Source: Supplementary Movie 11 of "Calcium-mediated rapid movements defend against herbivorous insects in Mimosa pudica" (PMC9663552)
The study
The authors make Mimosa pudica plants expressing the calcium sensor GCaMP6f, touch or wound their leaves, and record cytosolic calcium and surface electrical potential together, with and without drugs that interfere with calcium.

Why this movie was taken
It is the drug half of a pair; Movie 9 is the control. The cut leaf was fed 50 mM La3+ (a calcium channel blocker) through its petiole for 2-3 h, then left to recover for at least 1 h. Left: GCaMP6f fluorescence (brighter when calcium rises) in false colour, apparently purple low to yellow high, with the leaf upside down; a white arrow labels the leaflet wounded with scissors at 0 s. Two recording electrodes rest on the rachilla, the axis bearing the leaflets. Right: calcium change (ΔF/F0, red, left axis) and surface potential (mV, blue, right axis), plotted against time after wounding; the two shades presumably mark the two recording positions. Images every 0.2 s, clock 0.0 to 59.8 s. No scale bar visible.

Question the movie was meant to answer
After a leaflet is wounded in a La3+-treated leaf, what happens to calcium, surface potential and leaflet position along the rachilla towards its base?

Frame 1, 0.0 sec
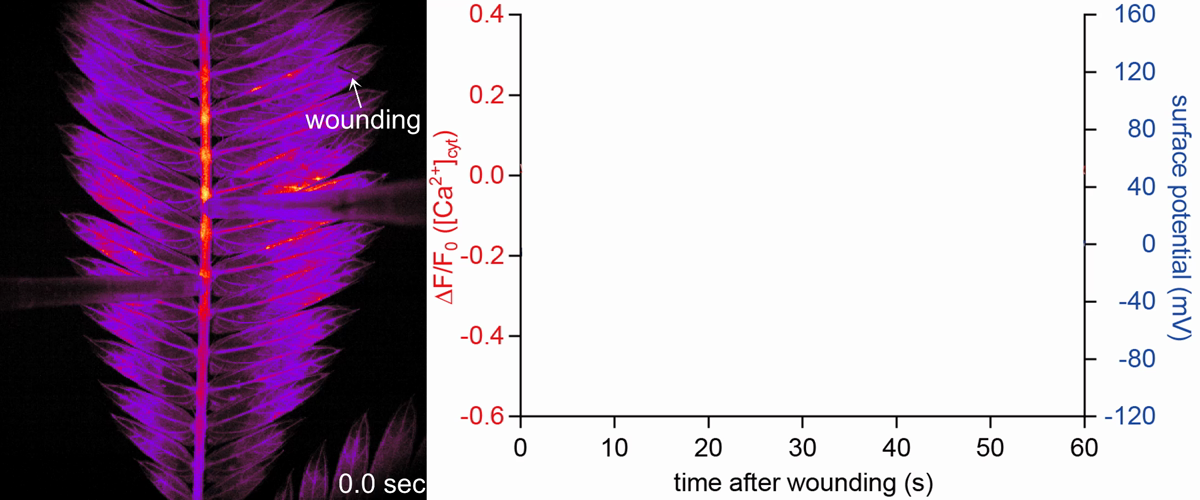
This is one pinna of a Mimosa leaf: paired leaflets along a rachilla, each joined to it by a small motor organ, the tertiary pulvinus. In untreated Mimosa, wounding a leaflet launches calcium and electrical signals that run through the vasculature of the rachilla. When they reach a pulvinus, its motor cells depolarise and lose ions, then water; turgor falls on one side and the leaflet pair folds within a second or two. Calcium entry is a candidate trigger for that ion release. La3+, fed through the petiole, should block plasma-membrane calcium channels, so the test is whether the signal still leaves the cut leaflet, passes the two electrodes in turn, and moves leaflets on the way.

At time zero the wound is already made: a short, narrow slit runs part of the way across one leaflet near its tip, a few leaflet pairs tipward of the first electrode, so any signal must first travel down this leaflet to the rachilla. The leaf is otherwise at rest. The leaflets on both sides are spread, so their pulvini still hold turgor after the feeding and recovery, and no trace has yet been drawn. GCaMP6f is brightest in patches along the rachilla, at the leaflet attachments, and in streaks on some leaflets. This is raw fluorescence, so the patches may reflect thicker tissue or more sensor rather than higher resting calcium; only a change from this baseline will count as a response.

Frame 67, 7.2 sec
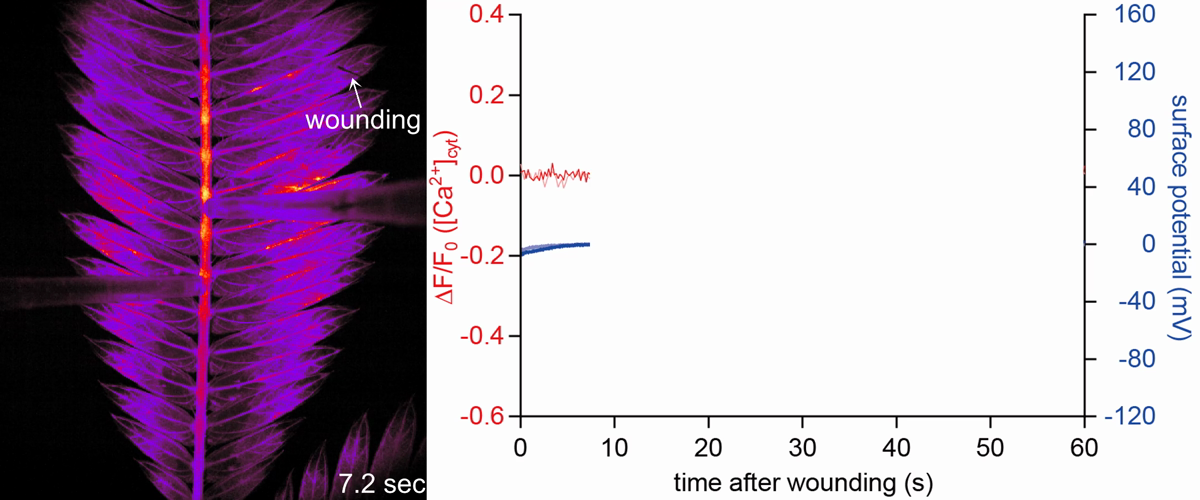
No long-distance signal has reached the recording sites in the first 7 s, and the pulvinar motor cells are keeping their turgor. ΔF/F0 at both positions only flickers within about 0.03 of zero, and the wounded leaflet, its neighbours and the rachilla show no brightening that spreads. All leaflets stay spread, including those nearest the cut.

Surface potential creeps up to about 0 at both positions, but from different starting points and at different rates: one rises from about -3 mV and is nearly level by 4 s, the other from about -6.5 mV and reaches zero near 7 s. Both are already rising at time zero, without a delay between them, so this is probably each electrode settling rather than an excitation passing along the rachilla. In the untreated control leaf of this study, the passing signal swings each electrode to beyond -110 mV within about half a second, one site after the other.

It is too early to credit La3+ with a block. In that control the calcium signal first had to travel down the cut leaflet, and the electrodes stayed silent until about 11 s. A delayed signal could still arrive here.

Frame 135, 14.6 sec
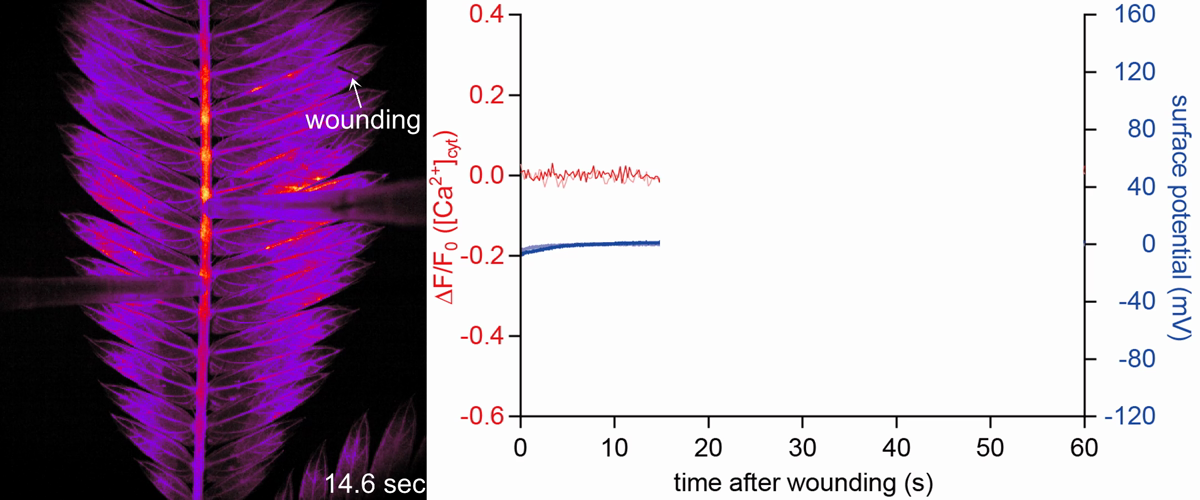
The leaf stays electrically and mechanically at rest: no excitation has reached either recording site by 14.6 s, and the pulvinar motor cells still hold the leaflets open. GCaMP6f fluctuates around baseline at both positions, with the small dip at the end no larger than earlier noise, and no brightening spreads from the cut leaflet into the rachilla.

Surface potential has flattened within 1-2 mV of zero at both electrodes, which supports the view that the early drift was settling. The wound itself is real: the slit in the cut leaflet has opened wider and darker since time zero, probably because tension in the turgid blade pulls its edges apart or the cut cells lose water.

The silence now begins to tell. In the study's untreated control leaf, the signal entered the imaged rachilla at about 10 s, passed both electrodes by about 12 s and had folded most leaflets by 14 s. Another untreated leaf was slower, however: calcium needed about 21 s just to travel down the cut leaflet to the rachilla, so a late signal is not yet excluded. If the silence lasts, the missing electrical change would place a block upstream of the motor cells, in starting or relaying the signal. La3+ also affects other cation channels, so this does not isolate calcium entry by itself.

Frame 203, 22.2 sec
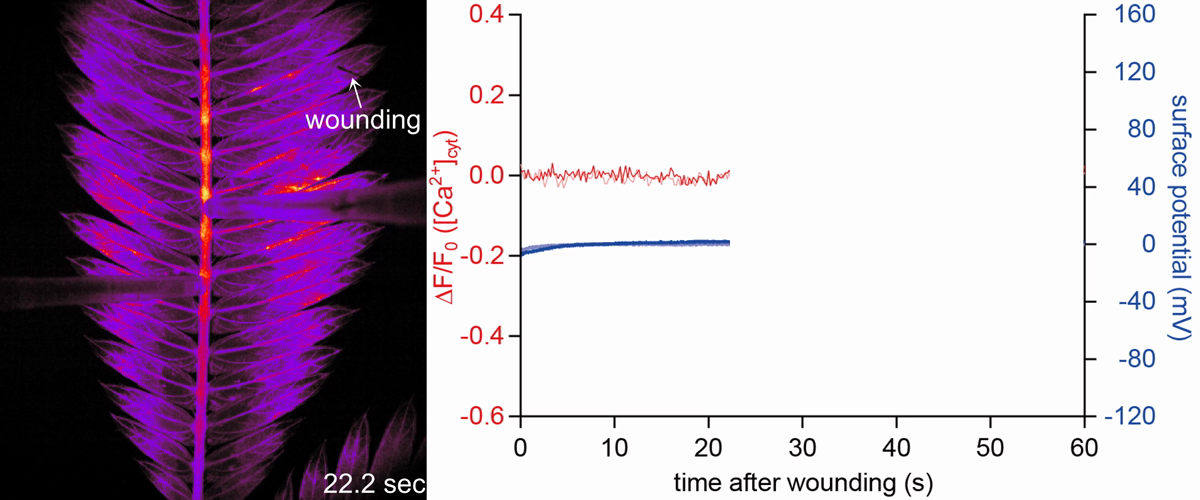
The leaf stays at rest through 22.2 s: no calcium or electrical signal passes either recording site, and the pulvini keep every leaflet spread, including those beside the cut. GCaMP6f at both positions sags to about -0.02 between roughly 17 and 21 s, then returns to zero. Leaflet blades away from the recording sites dim and recover over the same seconds, so this is probably a change in illumination or focus rather than calcium leaving the cytosol. Surface potential holds within about 2 mV of zero, with no slow depolarisation building up.

The continuing silence favours a failure to start or relay the signal over a delay. It leaves the motor cells untested, though: because no excitation is seen reaching them, this movie cannot say whether La3+ has also disabled their own calcium entry or ion release. Other work makes that plausible, since Mimosa tertiary pulvini treated with La3+ gradually lose the ability to fold (reviewed in PMC7284940). Their held turgor here shows only that they were not triggered, or could not respond.

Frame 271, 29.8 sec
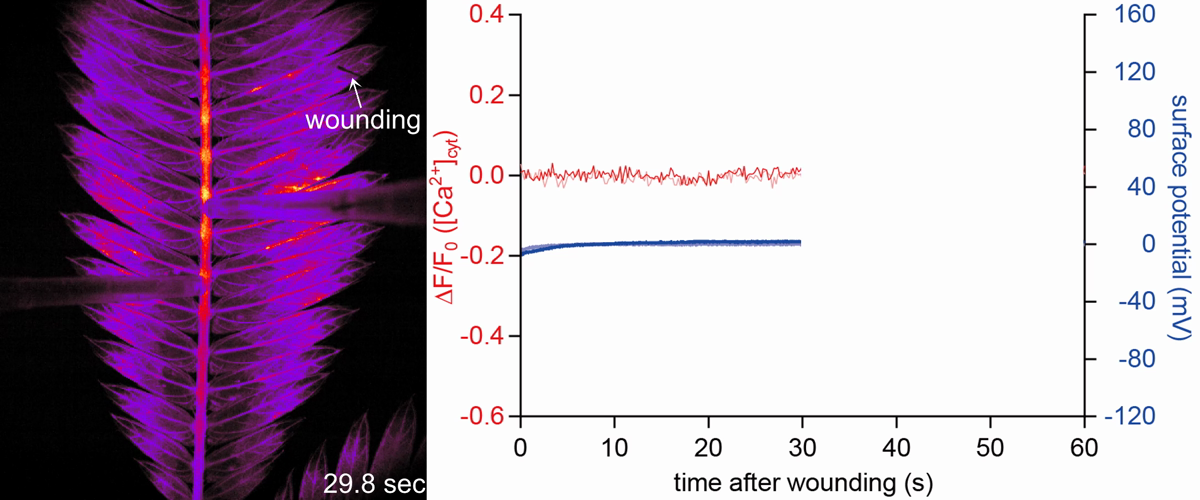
The leaf is still at rest half a minute after the cut: neither recording site registers an excitation, and the pulvini keep all leaflets spread. GCaMP6f at both positions has recovered from the shallow sag and flickers within about 0.03 of zero. The two sites sometimes wander slightly apart, but neither shows a sustained rise followed by one at the other, as a calcium wave passing along the rachilla would. Surface potential stays flat within about 2 mV of zero.

This also weighs against a slower wound signal. In the study's untreated control leaf, the first spike is followed by a second, slower negative shift of tens of millivolts with a second calcium rise, reaching the nearer site at about 20 s and the farther one at about 30 s. Such slow waves are thought to be carried by chemicals released from the wound and drawn along the xylem (PMC7284940). Here the nearer site has passed that time without a response, though the farther site may need longer. The slit in the cut leaflet still gapes, so the stimulus did not simply miss. La3+ probably prevents cells near the cut or along the vasculature from converting the injury into a self-propagating signal, although a wound too weak to excite the leaf remains possible.

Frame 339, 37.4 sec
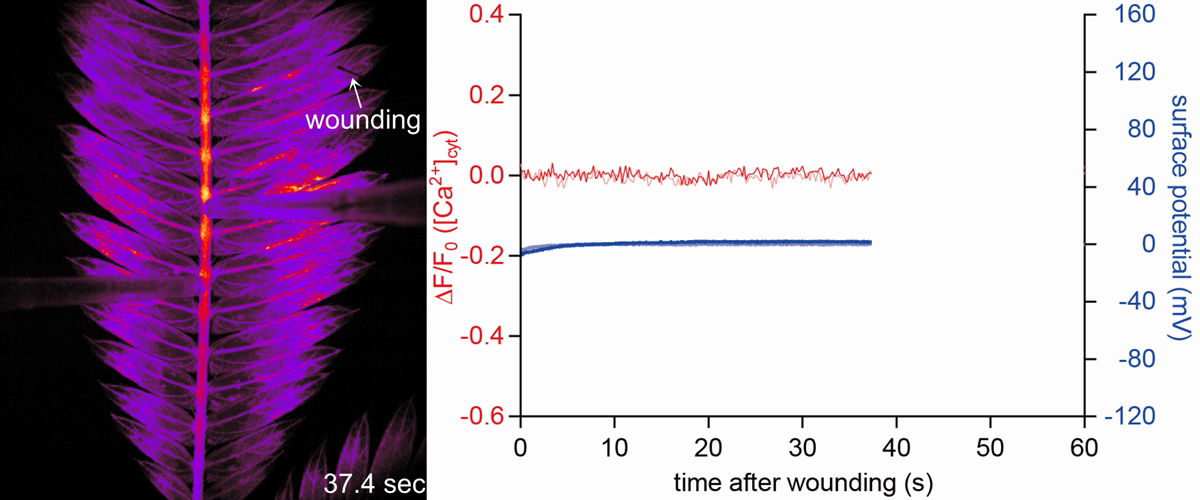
The leaf remains unexcited through 37.4 s: no calcium or electrical signal reaches either recording site, and the pulvinar motor cells still hold every leaflet open, including those beside the cut. GCaMP6f keeps flickering within about 0.03 of zero. One site dips briefly near 33 s and recovers, but surface potential does not move with it and the other site shows no matching change, so this is noise.

The agreement between the three readouts matters here. La3+ or the long feeding could have left GCaMP6f unable to report a calcium rise, but that would not flatten the surface potential or keep the leaflets spread, since neither depends on the sensor. A silent sensor alone therefore cannot explain the result. What remains is that excitation is absent along this stretch of rachilla, probably because La3+ blocks it, although a general loss of excitability in the treated tissue would look the same.

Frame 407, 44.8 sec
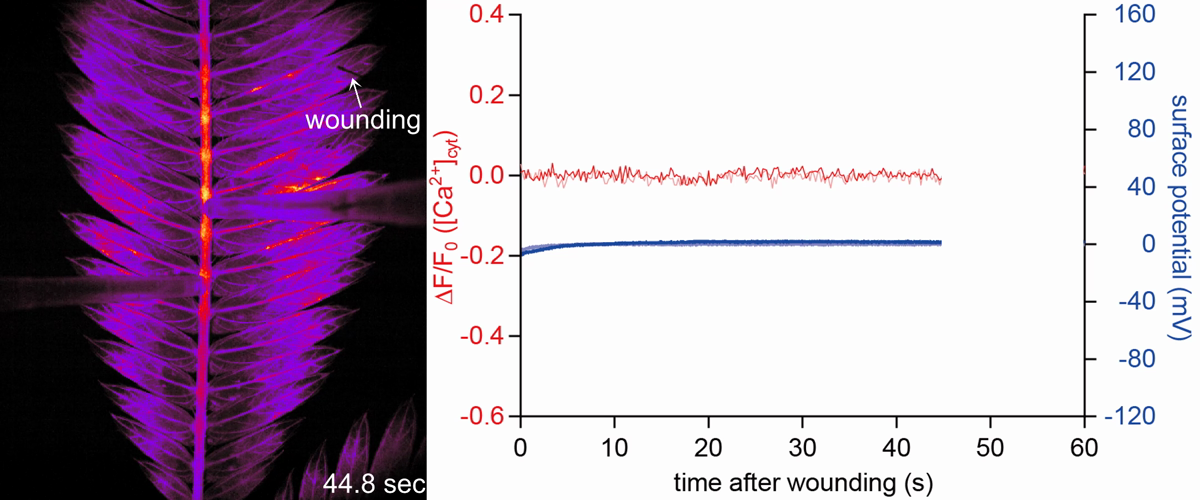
The leaf remains unexcited through 44.8 s, with no calcium rise or voltage change at either recording site and every leaflet still spread. GCaMP6f stays within about 0.03 of baseline, including a small dip at the end, and surface potential is flat near zero at both electrodes.

This steadiness bears on the health of the treated tissue. Pulvinar motor cells must keep their ions and water to hold leaflets open, which in plant cells depends on intact membranes and working proton pumps. Their sustained posture, with no creeping calcium rise, argues against gross La3+ poisoning or membrane leakage. It does not prove that the cells are still excitable: a cell can hold turgor yet be unable to fire. The flat surface potential cannot settle this either, because it reports changes relative to a reference rather than the cells' resting membrane potential.

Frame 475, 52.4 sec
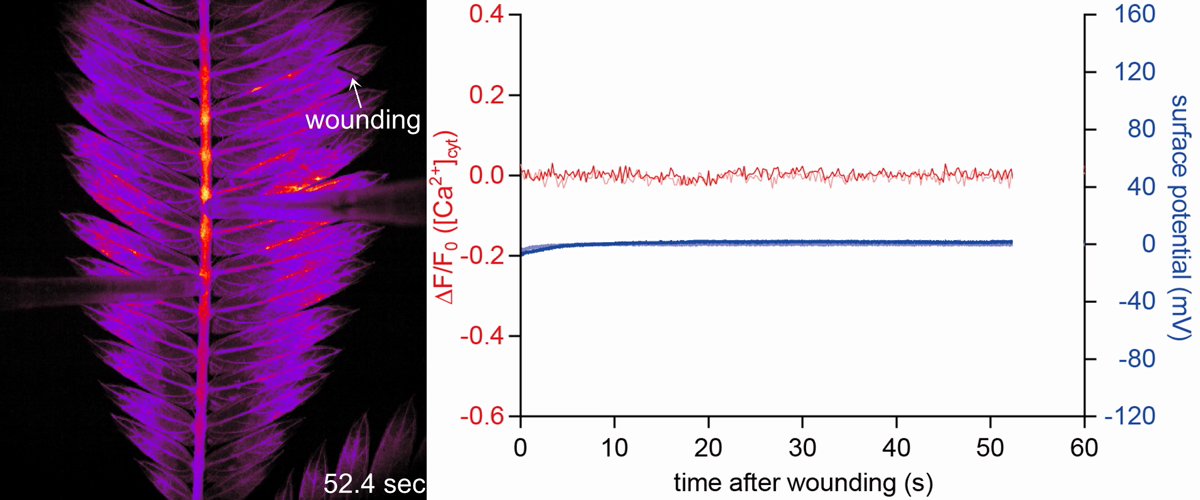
The leaf remains unexcited through 52.4 s: neither recording site shows a propagating calcium or voltage signal, and the pulvini hold every leaflet open. GCaMP6f at one site jumps to about 0.03 just after 45 s but falls back within about a second. The other site does not follow and surface potential stays flat near zero, so this is noise rather than a late calcium wave; a spike of the same size came at about 3 s.

The failure probably begins in the cut leaflet itself. In an untreated leaf from the same study, the wounded tip brightens within about 6 s, and a calcium front then runs down the midvein, reaching the rachilla at about 21 s. Here the tissue beside the slit and along the leaflet's veins stays within about 2% of its starting brightness, although the slit keeps gaping. La3+ fed through the petiole probably travelled in the xylem and reached the tissue around the veins. How much reached the blade is unknown, and a rise confined to a few cells at the cut edge could go unseen at this scale, so a block at the wound cannot be fully separated from one early in the leaflet's vein.

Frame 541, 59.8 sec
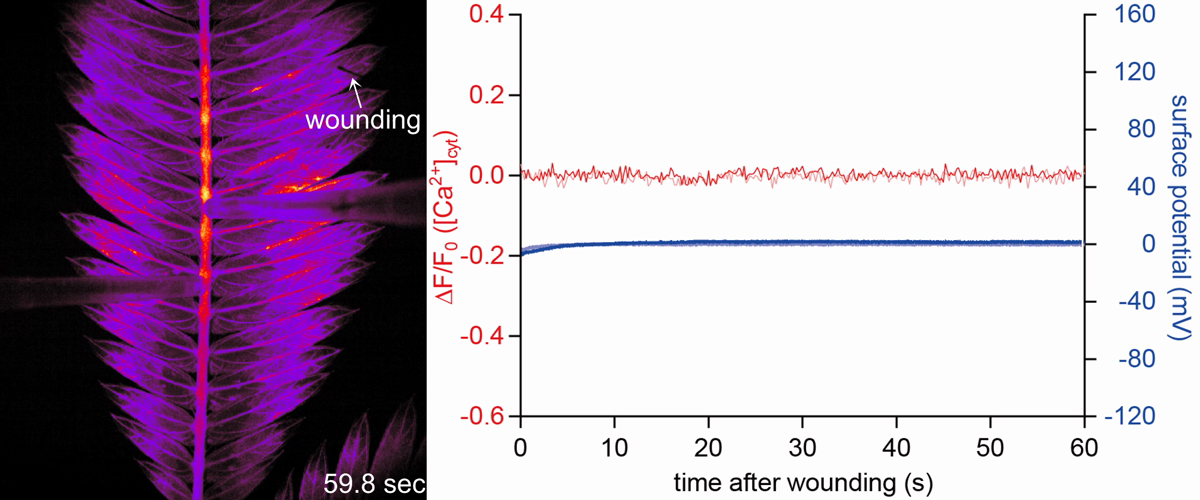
The leaf ends the recording as it began, unexcited. From 52.4 to 59.8 s no calcium rise or voltage change passes either recording site, and the pulvini keep every visible leaflet spread, including the pairs nearest the cut. GCaMP6f stays within about 0.03 of baseline, and surface potential remains flat near zero. The slit in the cut leaflet now gapes clearly wider than at time zero, so the wound was real and stayed open.

For this treated leaf, then, wounding produced no detectable calcium wave, electrical signal or leaflet folding along the rachilla within a minute. The study's control leaf did all three: ΔF/F0 rose to nearly 0.3, each electrode swung beyond -110 mV about a second apart, and the leaflets folded. The joint loss suggests that calcium entry, or another La3+-sensitive cation flux, is needed to start or relay the signal. Motor cells that receive no signal would then keep their ions and water. Because everything is lost at once, this movie cannot show whether calcium normally precedes the voltage change or directly triggers ion release in the pulvinus. Earlier work found that La3+-treated tertiary pulvini gradually lose the ability to fold (PMC7284940), so the motor cells may be blocked here as well.

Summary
In untreated Mimosa, a wounded leaflet launches calcium and electrical signals along the rachilla. When these reach the tertiary pulvini, motor cells lose ions and water, turgor falls and leaflet pairs fold. In this La3+-treated leaf, none of that was detected. At 0 s the leaflets were spread, so the pulvini held turgor, and a slit was already open near the tip of one leaflet; it gaped wider through the minute. Surface potential crept up at both electrodes, from about -6.5 and -3 mV to near 0 by about 7 s, probably settling, then stayed within about 2 mV of zero to 59.8 s. GCaMP6f at both sites stayed within about 0.03 of baseline; a shallow sag at 17-21 s was shared by leaflet blades, and a blip just after 45 s did not develop into a wave. No leaflet folded, including those beside the cut. La3+ probably stopped cells near the wound or along the vasculature from starting or relaying excitation, leaving the motor cells untriggered. Whether those motor cells could still have responded is unknown.

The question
After wounding, this treated leaf showed no propagating calcium rise, no electrical signal and no leaflet movement along the imaged rachilla for a minute. The movie answers the descriptive question clearly. In the control (Movie 9), calcium entered the imaged rachilla at about 10 s, ΔF/F0 rose to nearly 0.3, the two electrodes swung beyond -110 mV at about 11.4 and 12.3 s, leaflets folded, and a slower wave followed at about 20 and 30 s. This recording covers all those times in silence. It answers the causal question only partly. The cut is visibly open, but a weaker stimulus or lost excitability after feeding remains possible in a single leaf, and La3+ can block other cation channels. An EGTA-treated leaf (Movie 15), in which external calcium should be chelated, was also silent over its 20 s record, which supports a need for calcium. Because calcium, voltage and movement are all absent here, their order cannot be read, nor whether calcium directly triggers motor-cell ion release.

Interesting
First, GCaMP6f is bright in regularly spaced patches along the rachilla, at the leaflet attachments, and stays so throughout. Similar patches appear in the untreated leaf, so they are not a La3+ effect. They could mean more sensor, thicker tissue or higher resting calcium at these junctions. The pattern is certain, its cause is not; a ratiometric sensor or a calcium-insensitive reporter would separate these.

Second, the cut leaflet shows no local brightening: tissue beside the slit and along its veins changes by less than about 2%. In an untreated leaf (Movie 5) the wounded tip brightens within about 6 s and a calcium front runs down the midvein to the rachilla by about 21 s. La3+ therefore probably blocks the response in the cut leaflet, before the rachilla. My confidence is moderate, because the magnification differs and a response a few cells wide could be missed. Imaging the cut edge at the same high magnification with and without La3+ would test this.

Third, both electrodes drift upward right after time zero, from different starting values and at different rates. Electrode settling is most likely: one electrode on the EGTA-treated leaf drifts the same way while its partner stays flat, and another La3+-treated leaf (Movie 12) shows no such drift. A small, non-propagating wound response is less likely but not excluded. Recording a long baseline before cutting would decide.

